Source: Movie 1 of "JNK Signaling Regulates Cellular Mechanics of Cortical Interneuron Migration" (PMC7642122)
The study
The authors culture explants of medial ganglionic eminence (MGE), the ventral forebrain region where cortical interneurons are born, from E14.5 mouse embryos on a layer of dissociated cortical cells. They film single interneurons and test what JNK signaling does in their migration, using an inhibitor or gene deletion.

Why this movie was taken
It is the control (DMSO vehicle, no inhibitor) for the drug experiment. Explant cells carry Dlx5/6-Cre-IRES-EGFP, so interneurons are GFP-positive (shown in white); the cortical feeder cells lack the transgene and are not labelled. At time 0 the field was placed at the distal edge of outgrowth from the explant. Confocal z-series, 20x objective, every 10 min for 12 h. Text cards introduce the clips: clip 1 shows the culture; clip 2 shows three tracked interneurons, with tracks pseudo-coloured by time (colour key at lower right). Scale bar 50 µm.

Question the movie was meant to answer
How do MGE interneurons move over 12 h under control conditions, as a population and as individual cells (path, speed, displacement)?

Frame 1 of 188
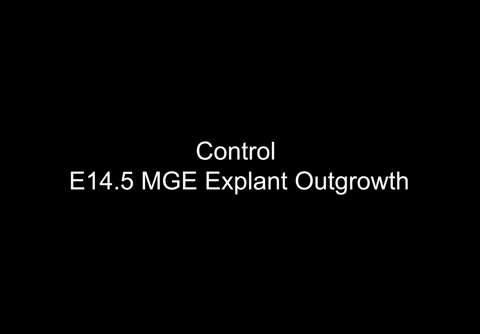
Cortical interneurons are born in the ventral forebrain, many of them in the MGE, and must crawl a long way tangentially to reach the cortex. In this culture, an E14.5 MGE explant supplies the migrating neurons and a layer of dissociated cortical cells supplies the substrate, with its adhesive surfaces and probably secreted cues. Dlx5/6 regulatory elements drive Cre and EGFP in the GABAergic lineage, so GFP fills the interneurons while the feeder cells stay dark.

From other work, these neurons move in a two-stroke cycle. A branched leading process samples the surroundings, a swelling containing the centrosome and Golgi advances into it, and then the nucleus jumps forward, drawn by microtubules and dynein and pushed by actomyosin contraction at the rear. Choosing one branch and retracting others steers the cell. JNK, a stress-activated MAP kinase, can phosphorylate microtubule regulators such as doublecortin and MAP1B, so it could plausibly influence several of these steps.

With DMSO vehicle, JNK signaling should be intact, giving the baseline path, speed and displacement for comparison with inhibited cells. This opening card only names the control MGE outgrowth; no cells are visible, so their starting state cannot yet be judged.

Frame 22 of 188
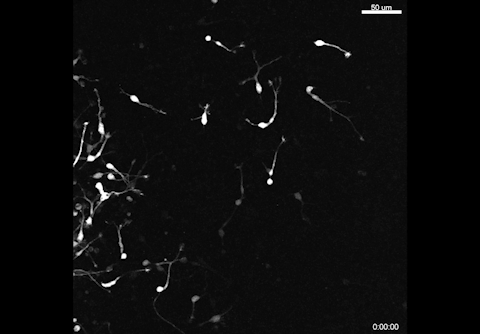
At the start of filming, the interneurons are already polarised and have left the explant, so the movie catches migration under way. They are crowded on one side, probably toward the explant, and thin out into scattered single cells on the feeder layer. Most carry one dominant leading process, some about 50–90 µm long and tipped with a growth cone or short branches. One cell's process splits into three arms, which probably sample alternative routes before one is kept.

The cells appear to be at different points in the two-stroke cycle. In two, a rounded soma sits roughly 12–15 µm behind a swelling in the leading process, joined by a very thin neck. That is the arrangement expected just before the nucleus jumps, though GFP alone does not show the centrosome or Golgi. Others have the soma drawn up to the process base. Leading processes point in varied directions, not uniformly away from the explant, suggesting individual steering. A single time point cannot give speed.

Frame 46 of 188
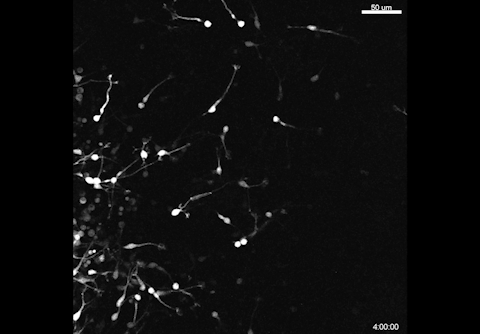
The interneurons migrate actively but intermittently, and new cells keep emerging from the crowded explant side. In the lower half, the brightly labelled front advances roughly 100 µm in 4 h, while several cells in the upper group leave across the top edge. Net outward spread therefore coexists with individual headings, including some leading processes pointing sideways or backward.

One outlying neuron shows the steering. Its soma travels about 90 µm along the path of its long leading process in the first 90 min, then stays almost still until about 2:40. New side branches appear near the soma at 0:50–1:10, while it is still advancing. During the pause, one of them lengthens outward at an angle as the old distal process thins and fades. The soma then follows the new arm and has left the field by 3:50. Selecting one branch, probably through microtubule stabilisation and withdrawal of its rival, thus changes direction without turning the whole cell.

Neck-and-swelling shapes recur in different cells, consistent with unsynchronised nuclear jumps.

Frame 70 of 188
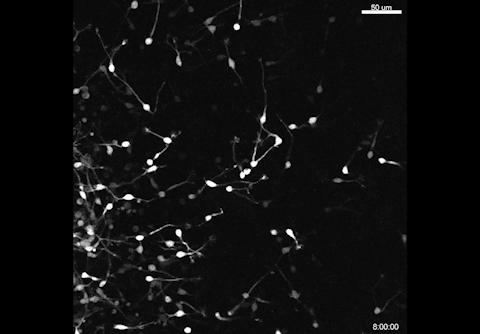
The interneurons keep dispersing as individuals, and scattered cells now occupy outer territory that was nearly empty at 4:00. The crowded side stays dense, so the explant probably continues to replenish the leavers.

One leading neuron shows how pausing and branching shape its path. Its soma advances about 75 µm by 5:20, including roughly 50 µm in 40 min, then gains only about 15–20 µm over the next 80 min, slipping back briefly on the way. During that slow phase its leading process forks; by 7:20 the more obliquely angled arm dominates, and the soma then covers nearly 40 µm along that heading by 8:00. Its net displacement, about 140 µm in 4 h, therefore averages over fast and slow phases. The slow phase probably allows microtubules and traction to favour one arm before the nucleus is pulled in.

Two touching somata advance side by side, about 35–45 µm between 4:00 and 4:40, with the rear one drawing ahead. The overtaken soma then stays put while the other moves on, and they are about 30 µm apart by 5:20. Other cells meet and cross processes farther out by 8:00. Contact therefore need not halt migration, although GFP cannot show whether the cells adhere or signal to each other.

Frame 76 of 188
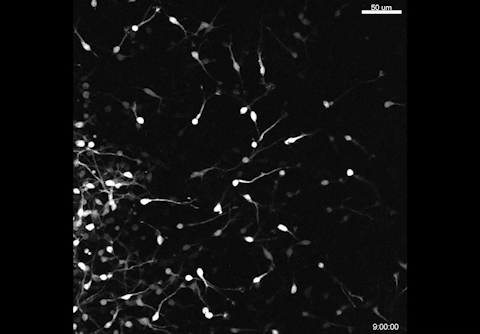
Consecutive 10-min frames now show that leading-process extension and soma movement are partly separate steps, as the two-stroke model predicts. One neuron next to the crowded explant side moves its soma only about 10–15 µm from 8:20 to 9:00, while its growth cone advances roughly 50 µm and forks. In a neuron of the upper group the balance is reversed: its soma moves about 60 µm in the hour, closing on a distal process that lengthens little.

A centrally placed interneuron gives the clearest jump. Its soma stays put until 8:50 while its leading process extends and bends; it then moves 20–25 µm along that process within 10 min. Microtubule pulling and rear actomyosin contraction probably drive this release, though GFP shows neither. A neighbour's soma reaches it during the pause and the two are apart by 9:00, but the pause began before contact, so contact did not cause it.

Another upper neuron moves about 50 µm by 8:40 with a component back toward the explant, so dispersal is not strictly outward.

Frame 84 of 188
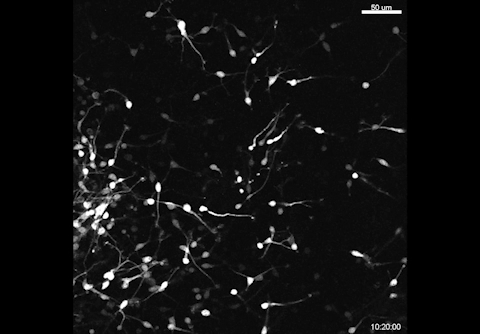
Interneurons keep leaving the explant in unsynchronised bursts, and several now use the same exit route. A lead neuron carries its soma about 60 µm along its leading process between 9:00 and 9:40, then only about 15 µm by 10:20. Behind it, a second soma advances about 40–45 µm from 9:40 to 10:10, closing much of the gap. The shared route could reflect contact between cells or a favourable feeder surface. By 10:20 the follower's leading process angles away from the leader's, so it still steers for itself.

One central neuron appears to die, the one that had moved up against the pausing neuron at about 8:50. Its soma and long leading process are intact at 9:00; the process is beaded at 9:10 and in pieces by 9:30, and the soma breaks into several bodies by 9:40. Ordinary retraction would not leave such a row of pieces, but GFP cannot distinguish apoptosis from other death or light damage. The loss is local: a neighbour whose soma reaches the remains at 9:30 moves about 60 µm past them by 10:10.

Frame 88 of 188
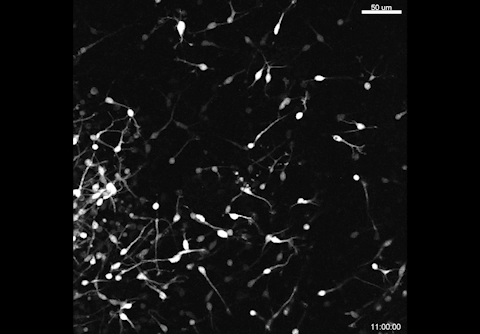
The interneurons again separate process growth from soma movement, and one cell beside the explant shows the cycle well. Its soma holds still from 10:20 to 10:40 while its leading process lengthens from about 50 to over 80 µm; the soma then jumps about 20 µm by 10:50 and pauses again. The extended process probably provides traction before actomyosin and microtubule motors move the nucleus. An outlying neuron uses its pause to steer: its soma stays almost fixed for 40 min while its leading process takes a new heading.

On the shared exit route, the follower moves about 55 µm along its own angled process, diverging from the leader, while a third soma travels about 65 µm behind it. This supports route sharing without fixed following, but cannot separate cell contact from a favourable substrate.

Another outer neuron travels about 50 µm back toward the explant, mostly between 10:40 and 10:50, so outward dispersal remains a population trend rather than a rule for each cell.

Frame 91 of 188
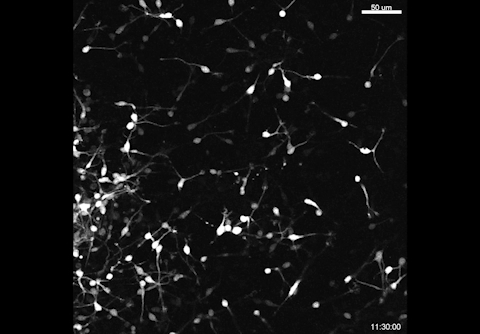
The interneurons now show several outcomes of process growth. Next to the explant, one soma travels about 55 µm along its own straight leading process, fastest after 11:20, while the tip also advances so the process stays roughly 80 µm long. Growth at the tip and nuclear movement can therefore overlap rather than strictly alternate.

Two other neurons bring their somata close to a fork, moving about 35–45 µm, and both arms persist at 11:30. The nucleus can thus approach a branch point before the heading is settled; unequal traction or microtubule stabilisation probably decides it later.

An outlying neuron does the opposite: its soma stays fixed behind a swelling while the distal part of its process is lost after 11:20, shortening it from about 75 to 50 µm and leaving a split tip. Neither a long process nor a swelling guarantees a jump.

On the shared route, the lead neuron creeps only about 10–15 µm and the somata behind it close up. A neuron arriving from beside the route surges about 45 µm between 11:10 and 11:20 and comes up against them by 11:30. Whether they adhere there is unclear.

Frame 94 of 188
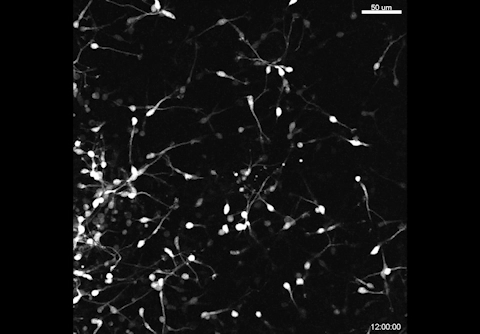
The interneurons are still repolarising and jumping at 12:00, so migration in this control culture shows no general slowdown by the end of filming. The outer neuron that had brought its soma up to a fork now keeps neither arm: both withdraw by 11:50 and the soma shifts about 15 µm back toward its former rear. Branch choice can therefore end in a partial reversal, probably because neither arm gained enough traction or stable microtubules. A neuron in the upper group also redirects, extending a roughly 50 µm process toward the lower group while its soma moves only about 15 µm.

Nearby, another soma waits until 11:40, jumps about 25 µm by 11:50, and joins several somata where processes cross. On the shared route, the lead neuron now barely moves, shifting only about 5 µm, and the somata behind it stay mostly bunched, perhaps through adhesion or crowding. One of them steers out sideways by about 25 µm, so the gathering does not trap every cell. The outlying stalled neuron still has not moved its soma, although its split tip regrows as two thin arms.

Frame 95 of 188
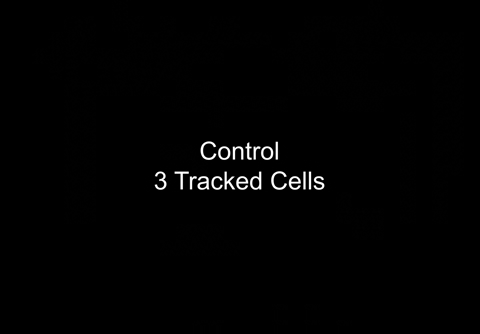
No biology passes in this interval: the control population clip has ended at 12:00, and a card introduces three tracked interneurons, so the missing cells reflect an edit rather than death or departure.

Following single somata matters because each interneuron's path adds together nuclear jumps, pauses and changes of leading process. A cell that jumps fast but often re-chooses its branch, or backs up, can cover a long path with little net displacement, whereas one that keeps a single process converts most of its movement into displacement. Speed mainly reflects how often and how far the nucleus advances; straightness mainly reflects how stable the heading is. JNK could plausibly affect either through microtubule regulation, so the control needs both measures.

Three cells can illustrate this variation but cannot represent the whole population, particularly if they were chosen because they stayed in view.

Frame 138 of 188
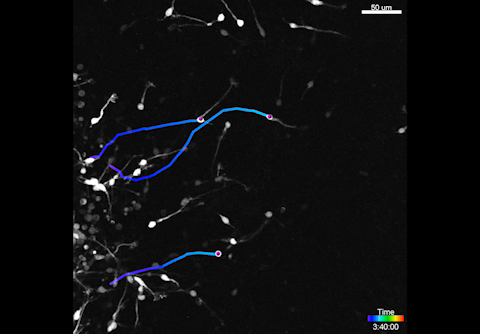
The same control culture is shown again from the start, now with three somata traced to 3:40, so these tracks re-measure movement already seen. All three interneurons leave the crowded explant side and disperse outward, but they spend their time differently. One follows a curved route of about 250 µm for roughly 215 µm net, averaging almost 70 µm/h. The other two cover about 150–165 µm along nearly straight paths, for about 145–150 µm net, near 40–45 µm/h. Bending therefore costs the fastest cell little displacement.

Pauses explain much of why the straighter cells are slower. The upper soma stays parked from about 2:50 while its leading process forks: at 3:00 one arm follows the old heading and another points off at an angle. By 3:40 the old arm is reduced to a short stub and the angled one is about 50–60 µm long, tipped with a growth cone, so the cell is probably steering before the nucleus moves. The lower soma barely moves from about 1:00 to 2:30, then resumes along nearly the same heading.

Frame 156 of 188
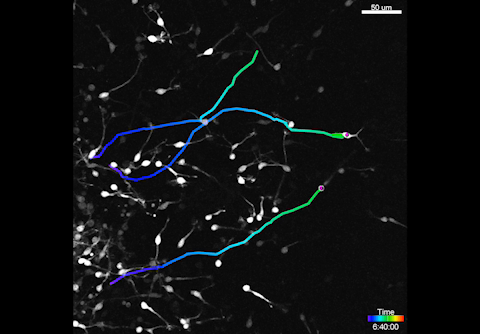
The three tracked interneurons change speed, so pace looks like a phase of the migration cycle rather than a fixed trait of each cell. The upper neuron, parked at 3:40, resolves its steering: its soma follows the angled process for about 110 µm by 5:40, where its track stops. This supports the idea that the new process sets the heading before the nucleus moves.

The previously fastest cell advances about 95 µm by 5:40, but its long leading process then fades from view and the soma slips back roughly 10–13 µm by 6:20. It recovers as new branches form at the front, and holds a forked process at 6:40. Probably the cell lost its forward anchorage and neither new arm has yet gained enough traction to commit the nucleus.

The lower neuron travels about 150 µm, catching and passing another soma, then stalls after 6:10. The two somata move forward together until 4:40; only the overtaken one then stays put, so contact did not stop the tracked cell.

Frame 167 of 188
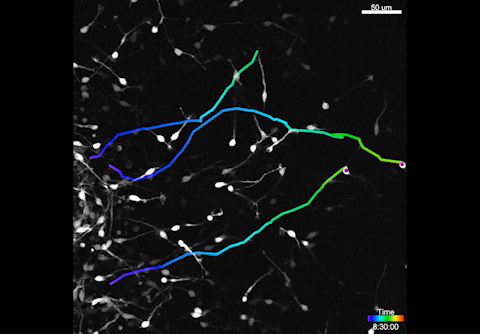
The two interneurons still being tracked spend much of this interval waiting, then move their somata quickly. The outer one resolves its fork: by 7:00 only the arm angled toward the lower track remains prominent. Its soma stays almost still from 7:00 to 7:30 while that arm lengthens by about 25 µm, then travels about 30 µm along it by 7:50 and reaches the field edge by 8:30. The kept arm probably gained better traction and more stable microtubules before the nucleus was drawn in.

The lower neuron barely moves until 7:30, advances about 30 µm by 7:50, then stalls again and slips back a few micrometres. The overlap of these bursts in two cells could be chance.

By 8:30 the outer neuron has covered about 475 µm for 375 µm net, and the lower about 365 µm for 335 µm net. The lower is straighter but slower, so steady heading and speed are separable even with JNK uninhibited.

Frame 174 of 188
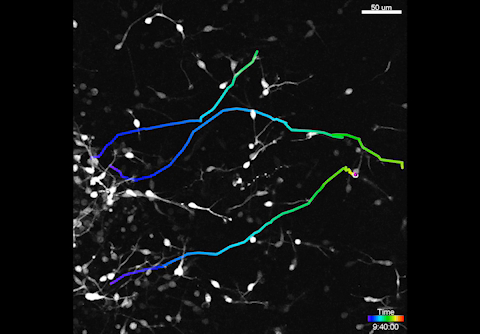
The lower tracked interneuron prolongs its stall while its neighbours keep migrating, so its pause does not reflect a general slowdown. Its soma shifts only about 13 µm in 70 min, with small reversals, adding roughly 10 µm to its net displacement. Probably no process has gained enough traction to commit the nucleus. The outer tracked neuron is last marked at 8:40, at the field edge, so the end of its track is a limit of view, not an arrest.

Near the explant, the lead neuron on the shared route extends first: its process lengthens from about 35 to 60 µm by 8:50 while its soma advances only about 10 µm. The soma then travels roughly 65 µm by 9:40 as two others line up behind it. Another soma moves about 30 µm back toward the explant along its inward-pointing process by 9:10.

The dead neuron's fragments still mark its former process at 9:40, so its debris was not cleared quickly.

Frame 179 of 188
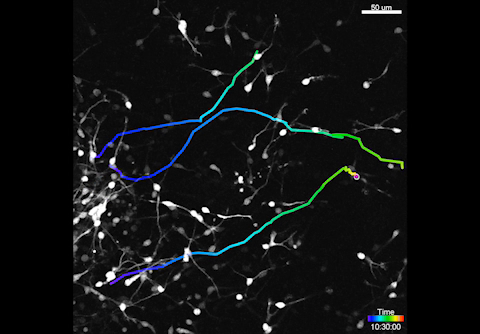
The interneurons keep moving in separate jumps, and one beside the explant shows the rhythm while turning. Its soma moves about 20–25 µm between 9:50 and 10:00, nearly stops, moves about another 25 µm by 10:20, then pauses again as its leading process lengthens. That process had already bent before the soma rounded the turn, and it now crosses the shared exit route almost at right angles. Meeting that stream therefore does not oblige a neuron to join it, although two followers do advance about 50–65 µm along it and close on the slower leader.

In the upper group, another neuron travels about 55 µm, mostly along the upper tracked cell's old path, hours after that cell passed. Direct contact with the tracked cell cannot explain this; a favourable feeder surface, lingering processes or chance could.

The lower tracked neuron remains stalled, shifting only about 3 µm. The dead cell's row of fragments is now fainter and less continuous, suggesting slow breakdown or dispersal.

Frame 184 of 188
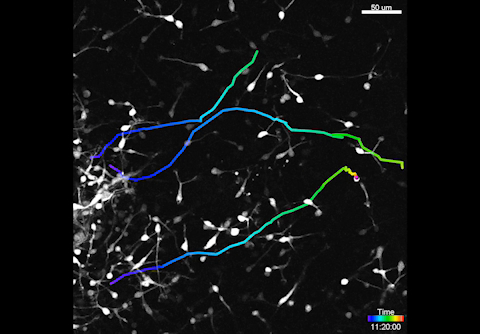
The lower tracked interneuron is still parked, but it is not idle: its soma shifts only 2–3 µm in 50 min while it swaps its leading process. At 10:30 a short side arm stands beside the old process; by 10:40 the old one has gone, and by 10:50 the new arm is about 80 µm long at a sharp angle to it, drawing back to about 70 µm by 11:20. Its stall therefore looks like re-steering. The nucleus probably waits for the new process to gain enough traction and stable microtubules.

Near the outer cell's old track, two interneurons pass in opposite directions. One follows the track outward, carrying its soma about 60 µm, fastest between 11:00 and 11:10, and slows near a fork. The other moves about 60 µm back toward the explant, mostly in one 10-min jump, but on its own line roughly 15–40 µm to one side. They show opposite headings in the same area, not two-way use of one path.

On the lower cell's early path, a neuron covers about 65 µm by 11:10 and draws level with a soma that barely moves. It then leaves the path, jumping about 45 µm to the somata on the shared exit route by 11:20. Sharing a route, even at close range, does not synchronise nuclear jumps or fix the heading.

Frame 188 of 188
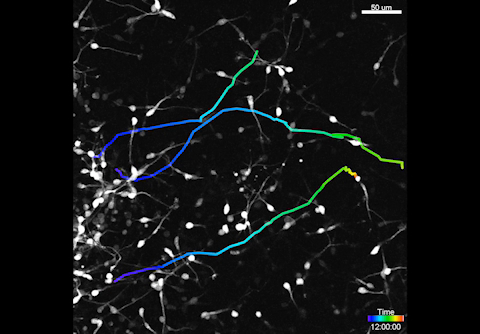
The lower tracked interneuron ends the movie still uncommitted: its soma shifts only about 2 µm while its re-aimed process is remodelled. The process draws back to about 50 µm by 11:30 with a split tip, then regrows as two thin arms, the longer reaching about 70 µm from the soma by 12:00. The heading is thus being sampled again, and having a long process is not sufficient for a nuclear jump. The cell finishes about 345 µm from its start, almost all gained by 8:30, so the long stall lowers its net rate from about 39 to 29 µm/h without bending its path much.

Its neighbours keep moving. Near the explant, a neuron with a straight process over 70 µm long carries its soma about 50 µm along it in 20 min, crossing the tracked cell's early path, then nearly stops by 11:50. Another brings its soma about 20 µm to a fork by 11:40 and then moves only slightly, keeping both arms at 12:00, probably because neither yet dominates in traction or microtubule stability.

In this control, then, distance depends on pauses and branch choice as well as jumps; three tracks cannot give population averages.

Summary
MGE interneurons migrate by coupling a branching leading process to intermittent nuclear jumps. In other work, rear actomyosin contraction, with some microtubule pulling, drives these jumps (PMC4396449); GFP here shows only cell shape and movement. At 0:00 the interneurons were already polarised. By 4:00 the front had advanced roughly 100 µm, and by 8:00 scattered cells occupied the outer territory while the explant side stayed dense, probably replenished from the explant. Visible somata rose from about 40 to over 100 by 12:00. Cells jumped out of step. One central soma held until 8:50 while its process grew, then moved 20–25 µm in 10 min. Elsewhere, tip growth and soma movement overlapped. Cells usually turned by building a new process or keeping one arm of a fork before the soma followed, but at 11:50 one cell withdrew both arms and slipped backward. Some cells headed back toward the explant. One interneuron fragmented at 9:10–9:40. Jumps continued to 12:00, although one tracked cell had been nearly parked since 7:50.

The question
The movie answers partly. As a population, control interneurons spread outward with varied individual headings, including reversals (frames 22–94). Individually, they alternate bursts with pauses (frames 138–188):

- Outer cell: about 475 µm path and 375 µm net by 8:30, roughly 56 µm/h along its path, last marked at the field edge at 8:40.
- Lower cell: about 365 µm path and 335 µm net by 8:30, roughly 43 µm/h along its path, then a stall, ending about 345 µm from its start.
- Upper cell: about 280 µm path and 250 µm net by 5:40, roughly 49 µm/h along its path, where its track stops; it was parked for an hour from 2:50.

Paths are fairly direct (net/path about 0.8–0.9). Three tracks, only one lasting 12 h, cannot give population averages, and the control alone cannot show what JNK does.

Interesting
1. Interneurons reuse routes. Several leave by one path (9:00–11:30), another follows the upper track hours later, and one follows part of the outer track (by 11:20). Users can also leave: one neuron follows the lower track, then jumps off it to the shared exit route. Adhesive feeder cells or lingering processes could define routes without fixing heading. Confidence is moderate for reuse, low for cause. Test: label feeder cells and compare overlap with randomised tracks.

2. A long process does not ensure a jump. The lower tracked cell barely moves after 10:30 while it replaces its leading process, extends the new one to 70–80 µm, shortens it to about 50 µm with a split tip, and regrows two arms. Continued branch sampling may delay commitment, or nuclear release may need a separate signal or more traction. Confidence is high for the stall and remodelling, low for mechanism. Test: image centrosome, nucleus and myosin together, and compare stall lengths with JNK inhibited.

3. Somata gather where processes cross, in the upper group and on the exit route by 12:00. The exit-route leader stops there, while one neighbour steers out sideways. Adhesion, attraction or crowding could hold the others. Confidence is low, because a projected z-series may superimpose cells. Test: three-dimensional tracking against randomised positions, with adhesion blocked.

